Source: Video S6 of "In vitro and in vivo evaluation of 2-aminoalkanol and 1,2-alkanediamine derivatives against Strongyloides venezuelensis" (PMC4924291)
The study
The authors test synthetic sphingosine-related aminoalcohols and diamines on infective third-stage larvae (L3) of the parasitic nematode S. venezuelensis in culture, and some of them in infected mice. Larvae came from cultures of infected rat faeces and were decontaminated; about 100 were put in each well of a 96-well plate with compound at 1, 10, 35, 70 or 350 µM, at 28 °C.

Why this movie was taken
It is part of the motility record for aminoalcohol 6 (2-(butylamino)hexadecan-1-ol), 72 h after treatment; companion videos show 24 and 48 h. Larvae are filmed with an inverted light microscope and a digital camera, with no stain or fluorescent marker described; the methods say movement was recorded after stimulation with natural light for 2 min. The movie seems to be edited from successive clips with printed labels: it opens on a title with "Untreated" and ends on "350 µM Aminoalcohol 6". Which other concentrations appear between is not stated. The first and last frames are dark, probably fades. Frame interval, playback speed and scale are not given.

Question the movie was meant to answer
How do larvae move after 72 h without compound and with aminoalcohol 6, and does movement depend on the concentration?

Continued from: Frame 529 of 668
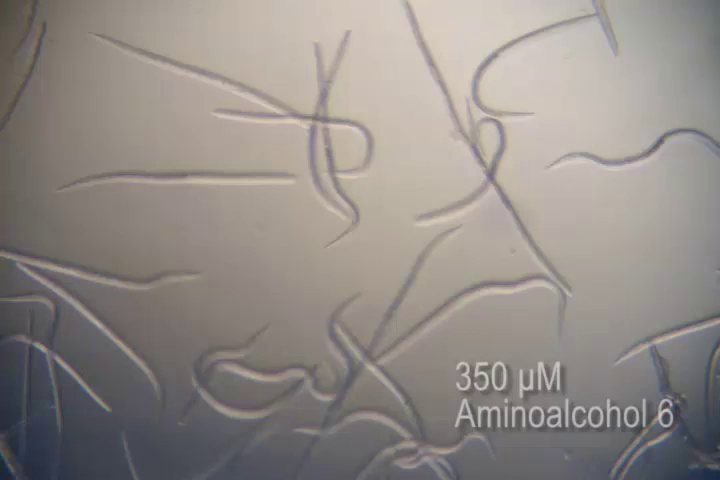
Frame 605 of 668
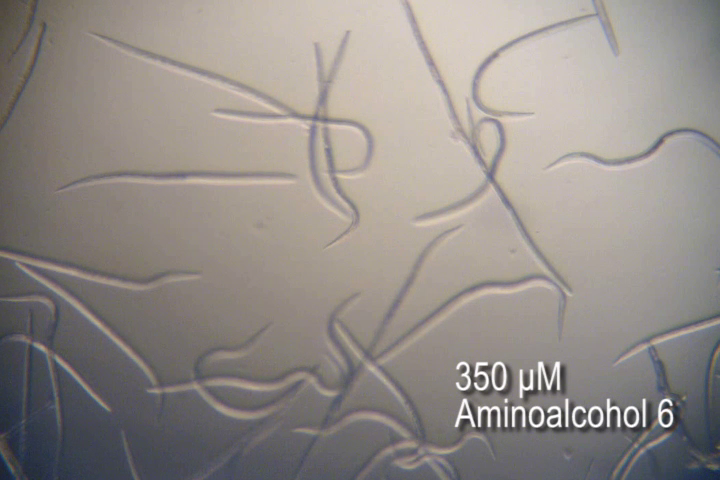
At 350 µM aminoalcohol 6, nearly all larvae hold their postures, whether straight, wavy, hooked or looped, so the bends seen at the start of this clip were mostly fixed shapes, not phases of undulation. One larva at the lower left is the exception. Its downturned end lifts outward and the bowed stretch behind it flattens, so much of the body straightens before it settles with its tip across a neighbour's. The change is slow, smooth and one-way, with no return bend.

Some residual muscle activity could explain this, with the outer side of the bend shortening as the inner side yields. Slow release of contraction, with the pressurised cuticle springing back, could produce the same straightening, so it does not prove coordinated control. The dark clump by the label and the thin bodies joined to it also creep very slightly without bending, which looks like passive settling.

The contrast with the rhythmic thrashing at 35 µM and the tangle's reversals at 70 µM suggests stronger inhibition at this dose, although stillness alone cannot separate paralysis from death.

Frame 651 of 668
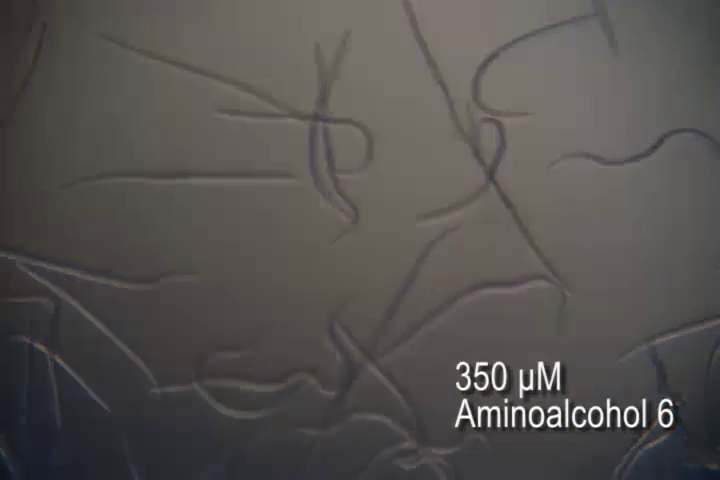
The larvae in 350 µM aminoalcohol 6 stay motionless until the clip ends: loops, hooks, waves and straight bodies all keep their shapes, and the fading contrast is the edit, not tissue breakdown. The lower-left larva that straightened earlier neither bends back nor moves again, so its one-way change looks less like undulation, though a last weak contraction remains possible.

The held shapes vary from body to body. In other nematodes, drugs that force sustained muscle contraction tend to shorten and stiffen worms, and those that silence muscle tend to leave them limp. This mixture fits neither pattern clearly. It could reflect broader failure of membranes or energy supply, but that is a guess.

Across the clips, vigorous thrashing survives at 35 µM, movement is confined to one tangle at 70 µM, and almost none remains at 350 µM. This supports concentration-dependent loss of motility, but separating death from paralysis would need larval counts and a touch or recovery test.

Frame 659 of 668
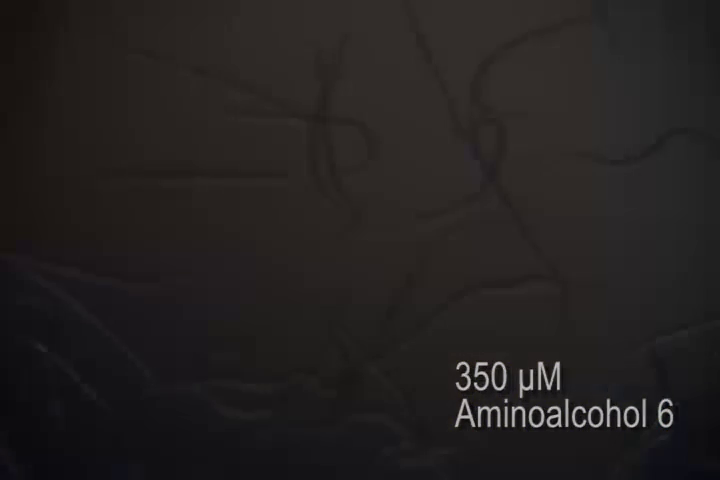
The larvae in 350 µM aminoalcohol 6 show no movement as the clip fades out: the looped larva, the hooked one above it and the wavy one beside them keep the same curves and positions for as long as their outlines can be followed. Bodies seem to thin and break up only because the picture darkens, so this is not evidence of cuticle rupture or dissolving tissue, and a small late twitch could be missed.

This adds a little more stillness to the earlier record but no new kind of evidence. The larvae may be dead, paralysed or too depleted of energy to contract, and the movie cannot choose between these. The apparent loss of motility with dose still rests on one short clip of different larvae per concentration.

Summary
Infective *S. venezuelensis* larvae do not feed, so stored reserves power their movement. In nematodes, motor neurons alternate contraction of dorsal and ventral muscles against a pressurised, flexible cuticle. The clips show different larvae 72 h after treatment; real time is unknown, so I give frames.

Untreated larvae (from frame 55 to just before 171) arched, reversed, coiled and uncoiled, although some bent little and a few were only displaced. In 80 µM edelfosine (about 171–271), several larvae still bent strongly, while others moved little or were pushed. In 35 µM aminoalcohol 6 (about 271–405), one larva thrashed rhythmically, closing into a C about every 29 frames and advancing slowly, and larvae in two tangles bent too, beside larvae with fixed postures. At 70 µM (about 405–529), strong reversals and coiling continued, but only within one tangle. At 350 µM (about 529–659), nearly all larvae held their shapes; one straightened once and did not bend back.

Neuromuscular control therefore survived in some larvae through 70 µM, while coordinated undulation was not seen at 350 µM.

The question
The movie answers this partly. Without compound, many larvae undulated and coiled after 72 h (frames 59–171). With aminoalcohol 6, some thrashed vigorously at 35 µM (271–405), activity was limited to one tangle at 70 µM (405–529), and almost none remained at 350 µM (529–651). The share of the field changed by movement was roughly 29% untreated, 16% at 35 µM, 6% in the first half of the 70 µM clip and 1% at 350 µM, falling to almost nothing by its end. These shares also depend on larval number, crowding and clip length. The trend fits concentration-dependent loss of motility, most clearly between 70 and 350 µM; the step from 35 to 70 µM is uncertain.

Each condition has one short clip of a few larvae, without counts or replicates, and 1 and 10 µM were not seen. The untreated and edelfosine clips also appear in the aminoalcohol 4 movie for 72 h, so they are shared references rather than separate controls for this compound. Some untreated larvae also bent little, so stillness cannot separate quiescence, paralysis and death.

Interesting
1. Larvae differed sharply within a well: at 35 µM one thrashed while close neighbours stayed fixed. This could mean unequal uptake, reserves or age, or simply rest. I am confident of the contrast, not its cause. Track individuals before and after dosing, stimulate the still ones, then measure lipid stores and compound uptake.

2. At 70 µM, visible activity was confined to larvae joined at a crossing point. Contact may stimulate movement, trapped larvae may struggle, or clumping may limit exposure; chance is equally plausible. In the 48 h companion movie, larvae lying apart still bent at this dose, so isolation alone does not stop them. Confidence is low. Compare isolated and clumped larvae across doses, including untreated ones, and rinse clumps to test adhesion.

3. At 350 µM, still larvae kept varied shapes with mostly continuous outlines, and one straightened without reversing. In the 48 h companion movie, a few larvae at this dose still curled and uncurled, so movement may fail progressively with exposure, although those are different larvae. Muscle, energy supply or internal membranes may have failed inside an intact cuticle. I am fairly sure of the held shapes, but the mechanism is a guess. Test washout recovery and touch response, then measure ATP, use a viability dye, and examine muscle by electron microscopy.

